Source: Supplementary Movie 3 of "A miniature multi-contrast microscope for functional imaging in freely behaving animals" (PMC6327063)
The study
The authors build a miniature microscope that images fluorescence, hemoglobin absorption and blood flow in the brains of unanesthetized rodents, and test it in several experiments.

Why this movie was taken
It belongs to a sound-stimulus test in an awake, head-fixed female tetO-GCaMP×CaMKII-tTA mouse, viewed through a cranial window over the left auditory cortex. Green light (570 nm) reflectance, inverted, reports total hemoglobin (HbT, a measure of blood volume); the GCaMP is not what is shown here. Each pixel is the fractional change from the mean pre-stimulus signal (1-3 s), averaged over about 30 trials of 10 s, with a 300 ms, 4 kHz tone at 3 s. Single panel, jet colors: dark blue low, red high. Images were smoothed with a 1 s moving average and a 3 × 3 pixel median filter. Playback is 1x; the movie probably covers about 1-10 s of the trial, but no clock is printed. Scale is roughly 5 µm per pixel (inferred); no scale bar.

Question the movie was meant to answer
Does the total hemoglobin signal across the auditory cortex change around the tone, and if so when, where and in which direction?

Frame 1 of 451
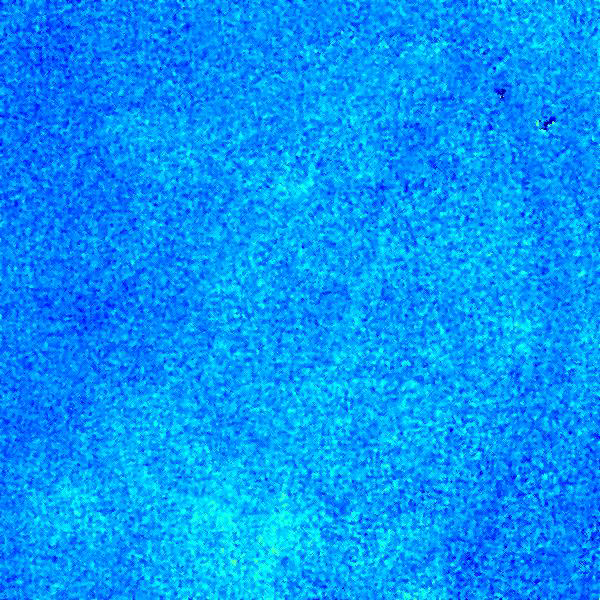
The auditory cortex of an awake mouse is at rest here, before the tone, with blood volume close to its reference level throughout the window. The tissue combines excitatory neurons, interneurons and astrocytes with a plumbing network: pial arteries on the surface, arterioles diving into the cortex, capillaries and draining veins. Red cells carry the hemoglobin that absorbs the green light, so HbT rises when these vessels hold more blood. In other work on sensory cortex, active neurons and neighbouring cells signal to arteriolar smooth muscle and capillary pericytes, which relax; the vessels dilate within about a second, and blood volume peaks a few seconds later. A brief 4 kHz tone should drive neurons tuned near that frequency, and the experiment asks whether local blood volume follows, with what delay and over what area.

For now HbT is low in the display range and nearly even, with no focal response or outlined vessel tree. One broad patch near the window's edge holds a slightly higher value, probably slow spontaneous vascular fluctuation or arousal-related change that thirty trials did not fully average out. Since each pixel is compared with its own baseline, this unevenness does not mean that patch is richer in vessels.

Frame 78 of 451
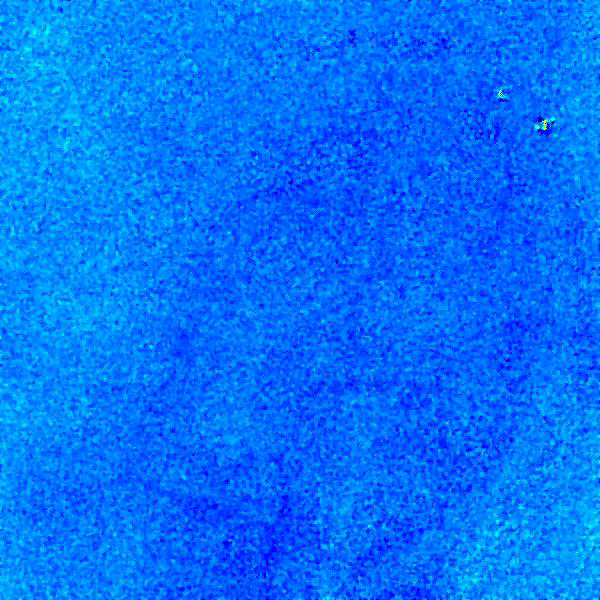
The cortex is still in its resting phase, and blood volume has drifted down across most of the window to a low point before just starting to recover. HbT rises a little at first, falls below its starting level through the central cortex, bottoms out at about 2.3 s and has barely turned upward by the end. The patch near the window's edge that began highest is now among the lowest, while the opposite flank and one corner have edged up. This reversal is partly built in: each pixel is referenced to its own 1-3 s mean, so tissue that loses blood over that period starts above the mean and ends below it. It supports the earlier reading of a slow fluctuation rather than a fixed feature.

This is about 2.5 s, before the tone, so neither the dip nor the turn is a sound response. Probably arterioles are constricting slightly and then relaxing through vasomotion or changing arousal, or blood volume is still settling after the previous trial; a small drift in illumination could look similar. No focal response has appeared.

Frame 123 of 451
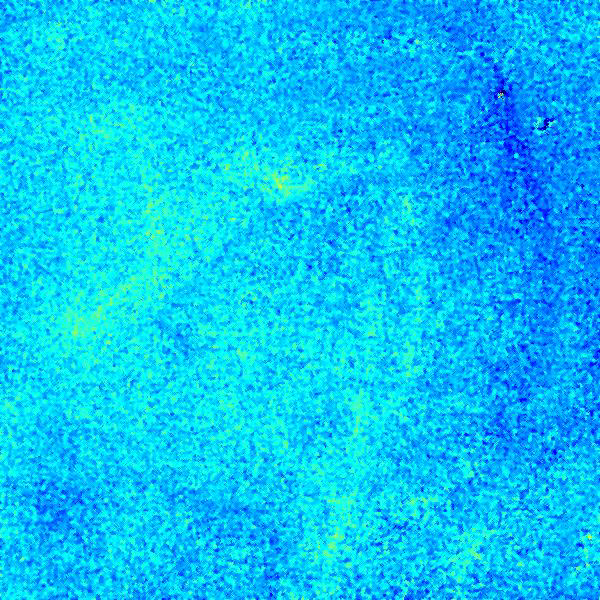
Blood volume is now rising across most of the auditory cortex, reversing the earlier dip, but the climb is under way before the tone and so cannot have been started by it. About three fifths of the interval's gain comes before tone onset at 3 s. HbT climbs first on the flank that was already edging up, then along narrow, vessel-like streaks and in a small patch toward the middle; the central tissue follows. Those elongated shapes suggest that surface arteries or arterioles are relaxing and holding more red cells, probably through the upswing of slow vasomotion or a change in arousal. In visual cortex of awake mice, large stimulus-independent HbT fluctuations follow pupil-linked alertness (PMC4922613).

The far flank lags, and a thin line there dips slightly, perhaps a vessel that is narrowing or passively compressed, or slight tissue movement at its edge.

The 1 s averaging is unlikely to explain the early start: in the companion calcium movie, on the same baseline, neurons brighten only just after 3 s, so the average seems to look backward in time. By the end, about 3.4 s, any tone-driven part is not separable, because the climb has not accelerated.

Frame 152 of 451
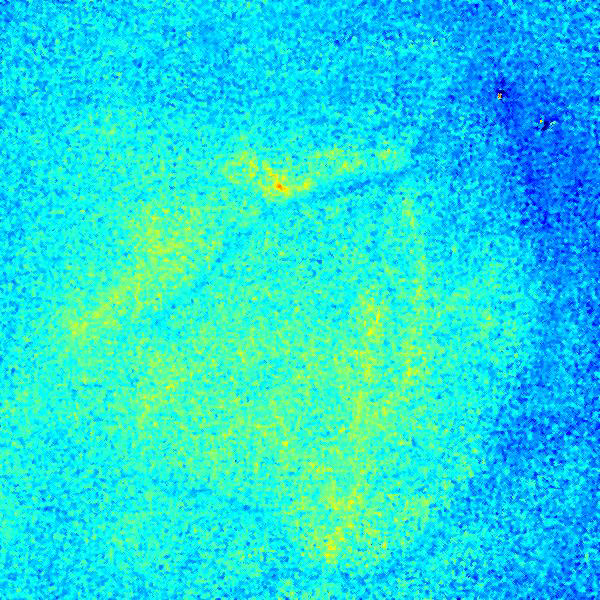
The auditory cortex is now filling with blood as a region, and the timing fits a tone response better than it did before. HbT rises slowly at first, then clearly faster over the last third of the interval, at an estimated 3.8 to 4 s, just under a second after tone onset. That is the delay expected for arteriolar dilation in other sensory cortex.

The small patch seen earlier gains most, and branching, vessel-like streaks strengthen with it, probably dilating pial arteries or arterioles. The tissue between them rises too, suggesting that smaller vessels below are also taking in red cells. The outer flank stays low, so the increase has a fairly sharp border there and is no longer well explained by a window-wide drift alone.

A narrow line crossing the region beside the strongest patch stays low. It may be a vein, which typically dilates little and late, though slight tissue movement can also pair high and low edges.

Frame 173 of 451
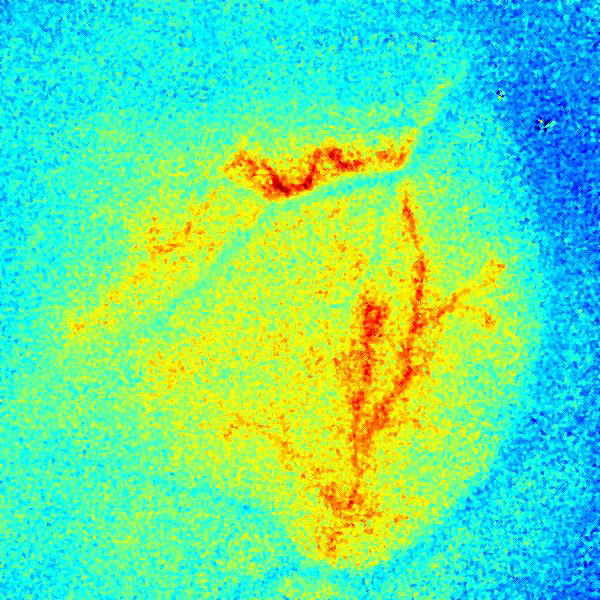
The auditory cortex is now in strong functional hyperemia: its arterial tree is dilating and filling, about 1.4 s after tone onset by the estimated clock. HbT climbs quickly throughout the interval, resolving the faint streaks into a forked trunk with side branches. The earlier "small patch" is now a winding vessel segment, still the strongest responder. This branching, early gain suggests pial arteries whose smooth muscle is relaxing.

The tissue between them rises together with the trunks, so arterioles and capillaries below are probably taking in blood too. In other cortex, dilation spreads upstream along the endothelium to pial arteries; 1 s averaging hides any such order here.

The narrow low line rises only modestly and continues well past the winding artery, which favors a vein over movement.

The responding region's rounded outer edge may be the rim of the exposed cortex, so the sharp border noted earlier is weaker evidence for a localized neural response.

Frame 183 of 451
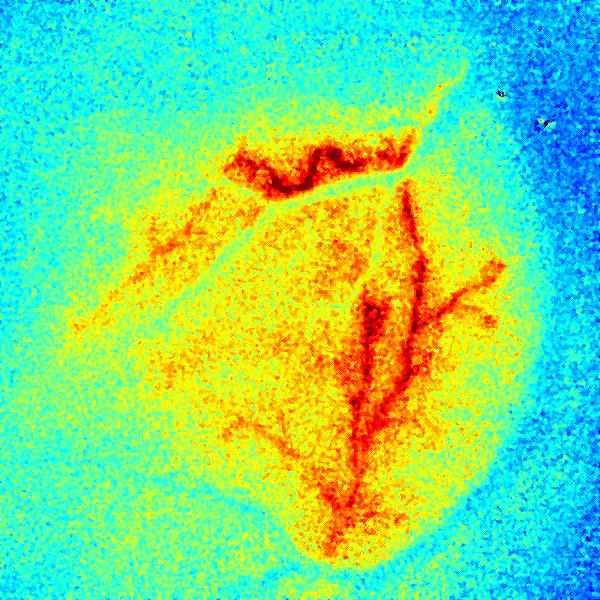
The arterial tree keeps dilating and taking in red cells, with no sign of a plateau by about 1.6 s after the tone on the estimated clock. HbT rises steadily along the winding segment, both arms of the fork and their side branches. A thin continuation beyond the winding segment also strengthens, so dilation involves much of this vessel's visible length.

The tissue fills unevenly: it gains most beside the forked arms and in a diffuse patch beyond the blunt end of the inner arm. That arm may end where arterioles dive into the cortex, making the patch their downstream microvascular bed. Whether it marks 4 kHz-tuned neurons cannot be judged from HbT alone.

A fainter low-response line now stands out as its surroundings fill, running from beside this patch toward the long low line. It resembles a tributary, strengthening the vein interpretation: these vessels gain some HbT, but less than the arteries.

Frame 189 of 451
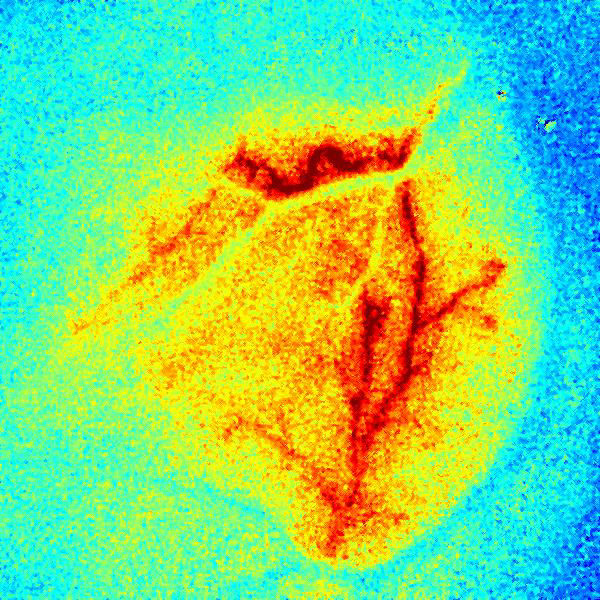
The cortex's microvascular bed keeps filling along with its arteries, at about 1.7 s after the tone on the estimated clock. Over roughly 0.1 s, HbT rises smoothly in the tissue between the vessels, most clearly between and beside the forked arms and in the patch beyond the inner arm. Arterioles and capillaries below the surface are probably taking in red cells as the supplying arteries stay relaxed, though blur from the surface arteries could add to the gain right beside them.

The winding artery and forked trunk also gain, but parts of them are near the top of the display range, so a plateau there could be hidden.

The presumed vein and its tributary rise slightly too, yet still lag their surroundings. This fits a modest venous volume increase, although tissue filling around and beneath them could contribute. The flank beyond the rounded rim stays low, and nothing has begun to recover.

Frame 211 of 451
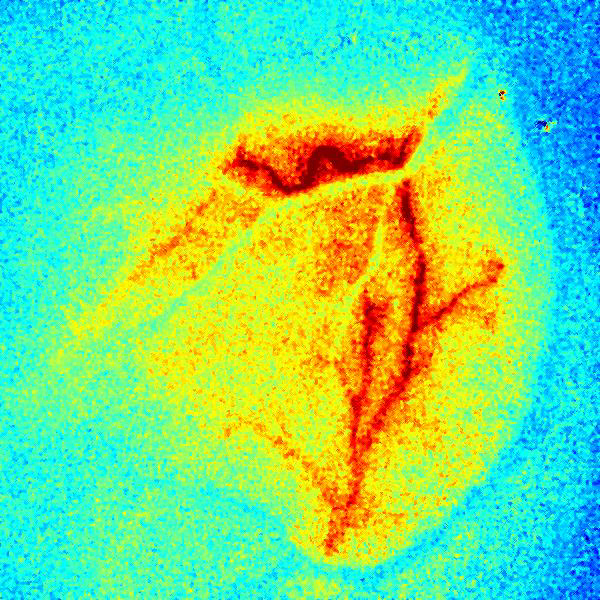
The cortex passes its blood-volume peak and begins to recover, even though the tone lasted only 0.3 s. On the estimated clock, HbT crests about 1.9 s after tone onset, then falls steadily through about 2.2 s. With neural drive probably fading, arteriolar muscle is regaining tone and the microvascular bed is shedding its extra red cells.

Recovery is uneven. The broad tissue away from the main trunks loses most, and the finer outlying branches fade with it. The forked trunk narrows toward its core as the tissue beside it falls, while the winding artery stays near the top of the display range, where a small change would be hidden.

The patch beyond the inner arm's blunt end also holds up better than its surroundings. This modestly strengthens the idea of a locally driven bed there, though a window-wide downward drift superimposed on the response could exaggerate the difference. The presumed vein shows no late filling; its contrast shrinks mainly because neighbouring tissue falls.

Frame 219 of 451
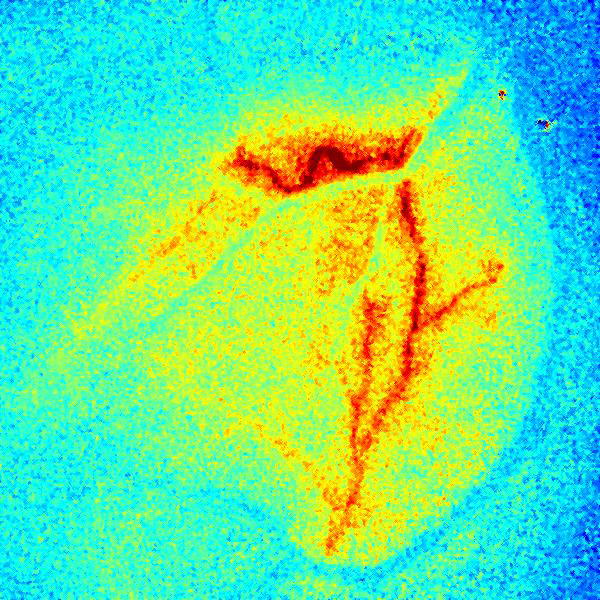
The cortex keeps giving up its extra blood volume, and the arteries have now clearly joined the recovery, about 2.4 s after tone onset on the estimated clock. HbT falls smoothly over roughly 0.16 s. The winding artery's saturated core shrinks mainly to its central loop, revealing a decline that the top of the display range could have hidden before. The forked trunk and side branches also weaken but stay well above the tissue, so arteriolar muscle is probably regaining tone while the arteries remain dilated.

The patch beyond the inner arm is fading too, though it still exceeds its neighbours, so its apparent persistence was only relative. The presumed vein falls with its surroundings rather than filling late, suggesting that its earlier slight rise came largely from tissue around and beneath it.

HbT also drops slightly beyond the rounded rim, so a window-wide component, such as systemic blood-volume change or illumination drift, probably adds to the local recovery.

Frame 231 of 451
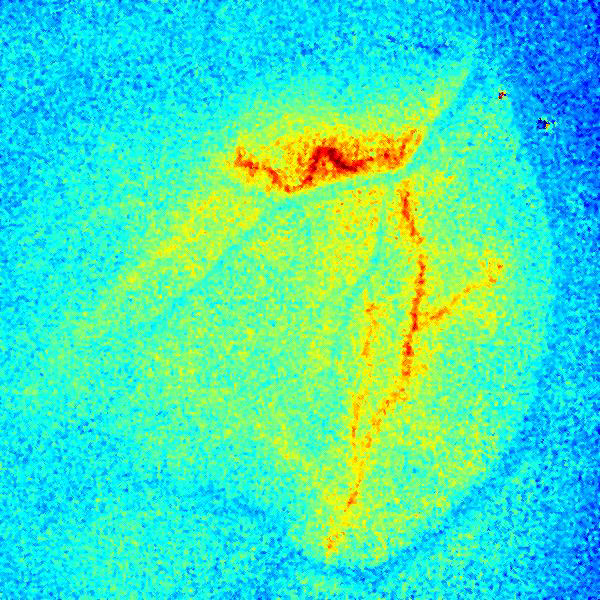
The cortex is losing its extra blood volume steadily, and the microvascular bed and smaller supply vessels are emptying ahead of the main ones, about 2.6 s after tone onset on the estimated clock. HbT falls smoothly over roughly 0.24 s. The tissue between the vessels has already lost nearly half of its peak gain. Against that tissue, the fork's inner arm and the outlying branch keep about 55 to 60% of their peak contrast and the outer arm nearly 70%. The inner arm fades to a thin, broken line, while the outer arm keeps a continuous core and the winding artery stays highest. Arteriolar muscle is probably regaining tone everywhere, with the larger arteries slightly slower; the winding artery's share is uncertain because its peak reached the top of the display range.

The patch beyond the inner arm declines in step with its surroundings and has nearly merged with them, weakening the case for a distinct, persistently driven bed.

The presumed vein and tributary also fall, still below the adjacent tissue, so no delayed venous filling has appeared. HbT slips beyond the rounded rim as well, though less than inside it, so a shared window-wide decline cannot explain all of the recovery.

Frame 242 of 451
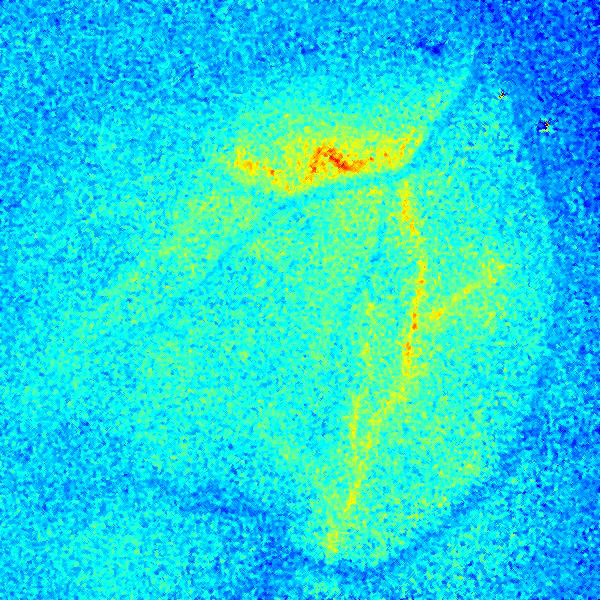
The cortex is moving toward its resting blood volume, with its largest arteries now losing their extra red cells visibly, about 2.8 s after tone onset on the estimated clock. HbT falls steadily over roughly 0.22 s, without a pause or rebound. The winding artery drops out of the top of the display range and keeps only a modest core at its central loop. The fork's outer arm thins and loses its strongest stretches, while the inner arm nearly merges with the tissue except near the junction. That sequence favors a shared return of arteriolar tone, with the smallest gains disappearing first.

Tissue around the winding artery remains higher than most of the cortex, either a microvascular bed still partly filled or blur from the artery above it.

The presumed vein and tributary fall too and stay distinctly low, so delayed venous pooling remains unsupported. The continuing decline beyond the rim still points to a window-wide component.

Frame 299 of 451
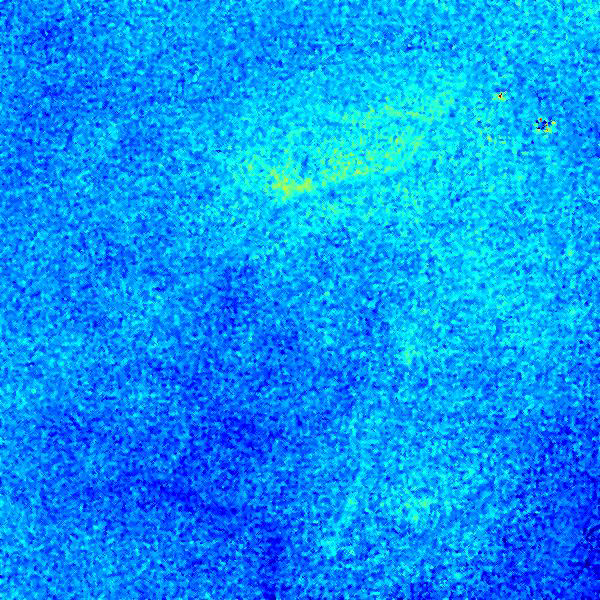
The cortex has lost nearly all of its functional hyperemia by about 4 s after tone onset on the estimated clock, as arteriolar tone probably returns. HbT falls fastest over the first half-second or so, then more slowly. The side branches and the fork's inner arm vanish first, then the outer arm, leaving only faint traces.

The winding artery's central loop fades into its surroundings, yet a diffuse band and one bend beside the presumed vein stay raised. Since the band outlasts the sharp artery, a partly filled microvascular bed now seems likelier than blur. The vein's outlying stretch and its tributary disappear as neighbouring tissue falls to their level, while the stretch along the raised band remains slightly low on both sides. Neither part shows late filling.

Central tissue keeps sinking and becomes one of the lowest areas. This could be a post-stimulus undershoot, known from other cortex, or the slow fluctuation seen before the tone. The upper flank beyond the rim rises meanwhile, so the shared decline suggested earlier is not uniform across the window and did not persist.

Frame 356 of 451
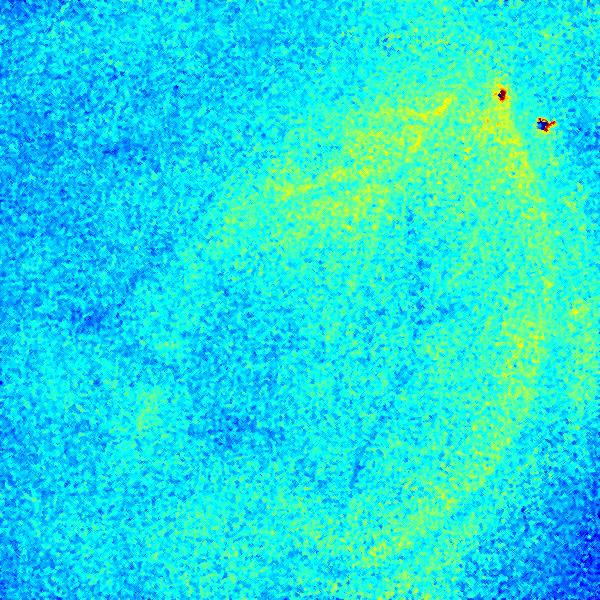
The cortex refills with blood, in a second, weaker and more diffuse rise about 5 s after tone onset on the estimated clock. HbT climbs across nearly the whole window for roughly a second, then levels off. Central tissue recovers too, so its earlier low was brief, fitting a slow oscillation at least as well as a lasting post-stimulus undershoot.

The pattern differs from the tone response: the forked and winding arteries do not light up again, and gain less than the tissue around them, so that thin stretches along the fork's outer arm now sit below their surroundings. Blood is probably gathering in the microvascular bed through vasomotion, arousal or a systemic change, rather than through renewed tone-driven dilation.

A thin line extending from the raised bend sharpens and then softens. It runs along the arterial side of the presumed vein, not over it: the vein itself rises only with the tissue and stays lower than both flanks. That argues against late venous filling, and the line may be a small neighbouring vessel or the edge of the raised band. The rounded rim gains strongly, perhaps from edge vessels, but slight brain movement there could mimic this.

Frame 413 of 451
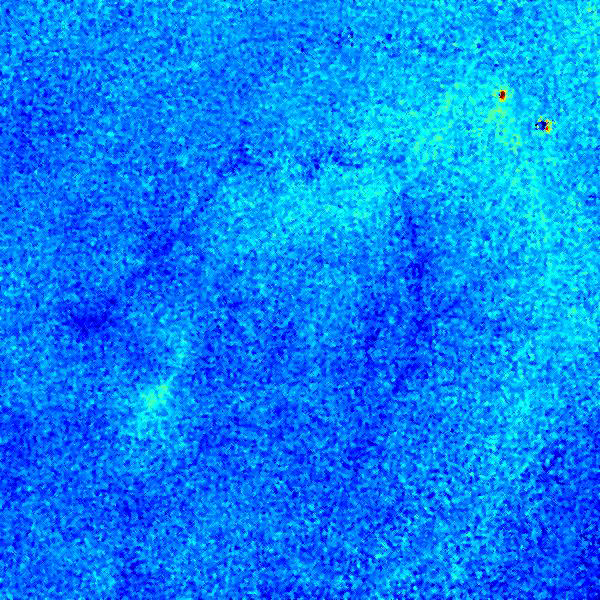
The cortex is giving back the diffuse second rise, and the vessels that dilated after the tone now stand below their surroundings, about 5 to 6 s after tone onset on the estimated clock. HbT falls steadily across nearly the whole window. The branched low line lies on the fork's outer arm. It falls a little faster than its flanks over the first half-second, sharpening, and then sinks at the same rate as the tissue, which blurs its outline. A second low line deepens along the outlying branch and reaches the winding artery, both of which had also filled after the tone. The order suggests arteriolar muscle tightening slightly ahead of the microvascular bed.

This could be an arterial undershoot after the earlier dilation or the constricting phase of slow vasomotion; the window-wide fall favors at least some shared oscillation or systemic change.

A short curved segment with a diffuse halo falls less than its neighbours and so stands out, perhaps a vessel outside the constriction. The raised streaks beside the presumed vein fade with the tissue. The rim also loses most of its gain.

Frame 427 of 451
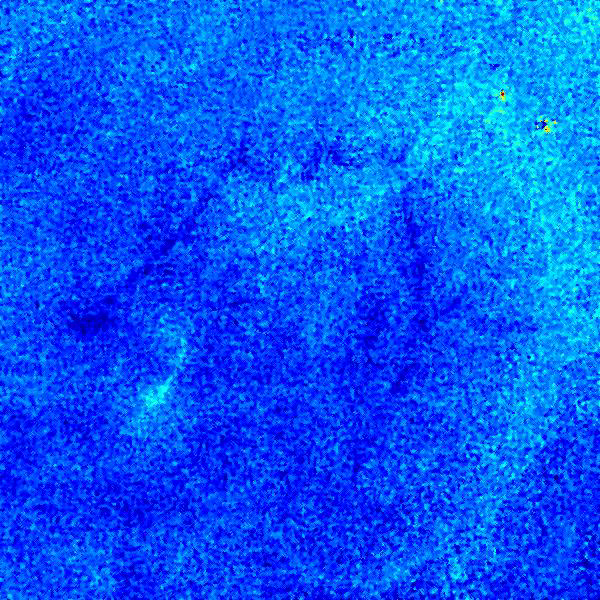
The cortex keeps shedding blood volume, with no sign of levelling off by about 6.5 s after tone onset on the estimated clock. HbT falls smoothly across nearly the whole window over roughly 0.3 s. The branched line near the fork's former course and the low line opposite both sink along with the tissue around them. That shared decline favors a slow vasomotor or systemic constriction over an arterial undershoot confined to the tone-responsive vessels, although the two could overlap. The lowest stretch, at the end of the opposite line, is nearing the bottom of the display range, which may hide further loss there.

The curved segment now declines too. Its diffuse halo fades more than its thin core, so a vessel outline emerges as the microvascular bed around it probably drains. It therefore lags the constriction rather than escaping it, as the last note suggested it might. The tissue toward the rim also falls but stays comparatively high, so the loss is shared without being uniform.

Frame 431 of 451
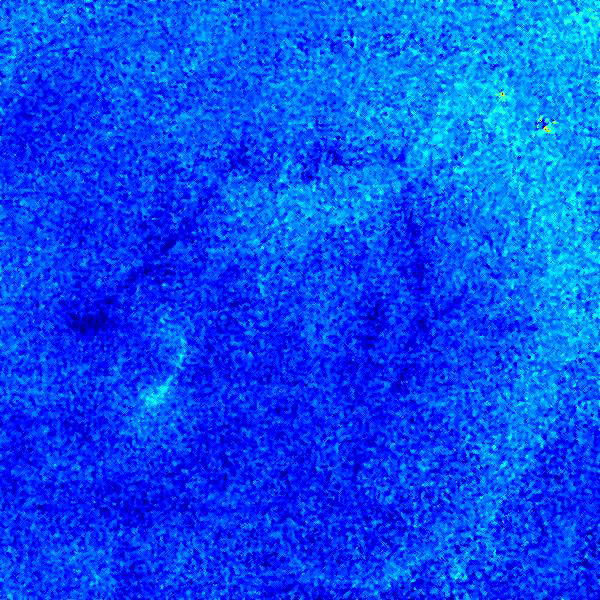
The cortex is still losing blood volume across the whole window over this roughly 0.08 s, about 6.6 s after tone onset on the estimated clock. The step is small only because the interval is short: HbT falls at about the same rate as just before, close to a sixth of the display range per second, with no sign of slowing yet. Central tissue, the low arterial lines and the tissue toward the rim all decline, the rim somewhat less.

The curved segment loses slightly more than the tissue around it, most at its thick end, continuing its delayed decline as the vessel and the microvascular bed around it probably lose red cells.

The branched line on the fork's former course and the line opposite keep their contrast with their surroundings, since vessels and tissue are falling together. That fits a shared vasomotor or systemic change better than constriction confined to the arteries that answered the tone. The tissue toward the rim stays comparatively high, and no new tone-like arterial filling appears.

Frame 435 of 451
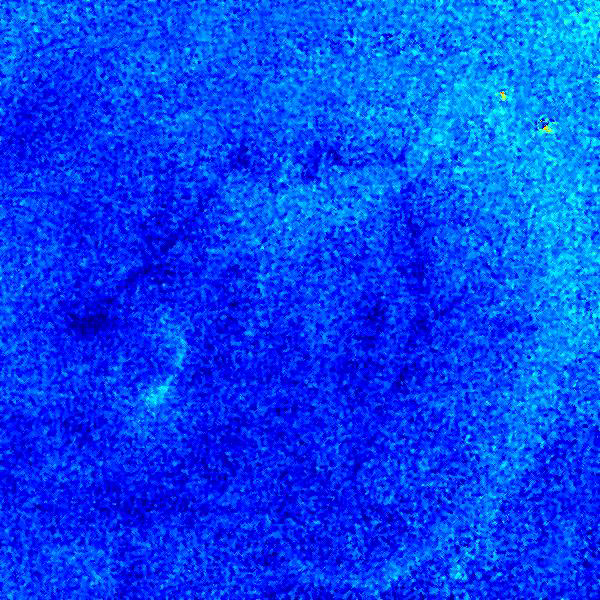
The cortex keeps losing blood volume across the window, about 6.7 s after tone onset on the estimated clock, but the fall is beginning to slow. Over this 0.08 s, HbT drops almost everywhere, at roughly three quarters of the preceding rate; central tissue loses about as much as the curved segment's arc, and the segment's thick end a little more. The decline is therefore shared, with the curved segment adding a modest extra loss as its vessel and microvascular bed probably give up red cells.

The slowing suggests that the late downswing is approaching its low. The 1 s averaging smooths any turn, so the underlying change could already be further along.

The branched line near the fork's former course and the line opposite stay below the tissue around them. Tissue toward the rim remains relatively high, and no artery refills. HbT alone cannot say whether arteriolar tone is still rising, or only held, while the bed drains.

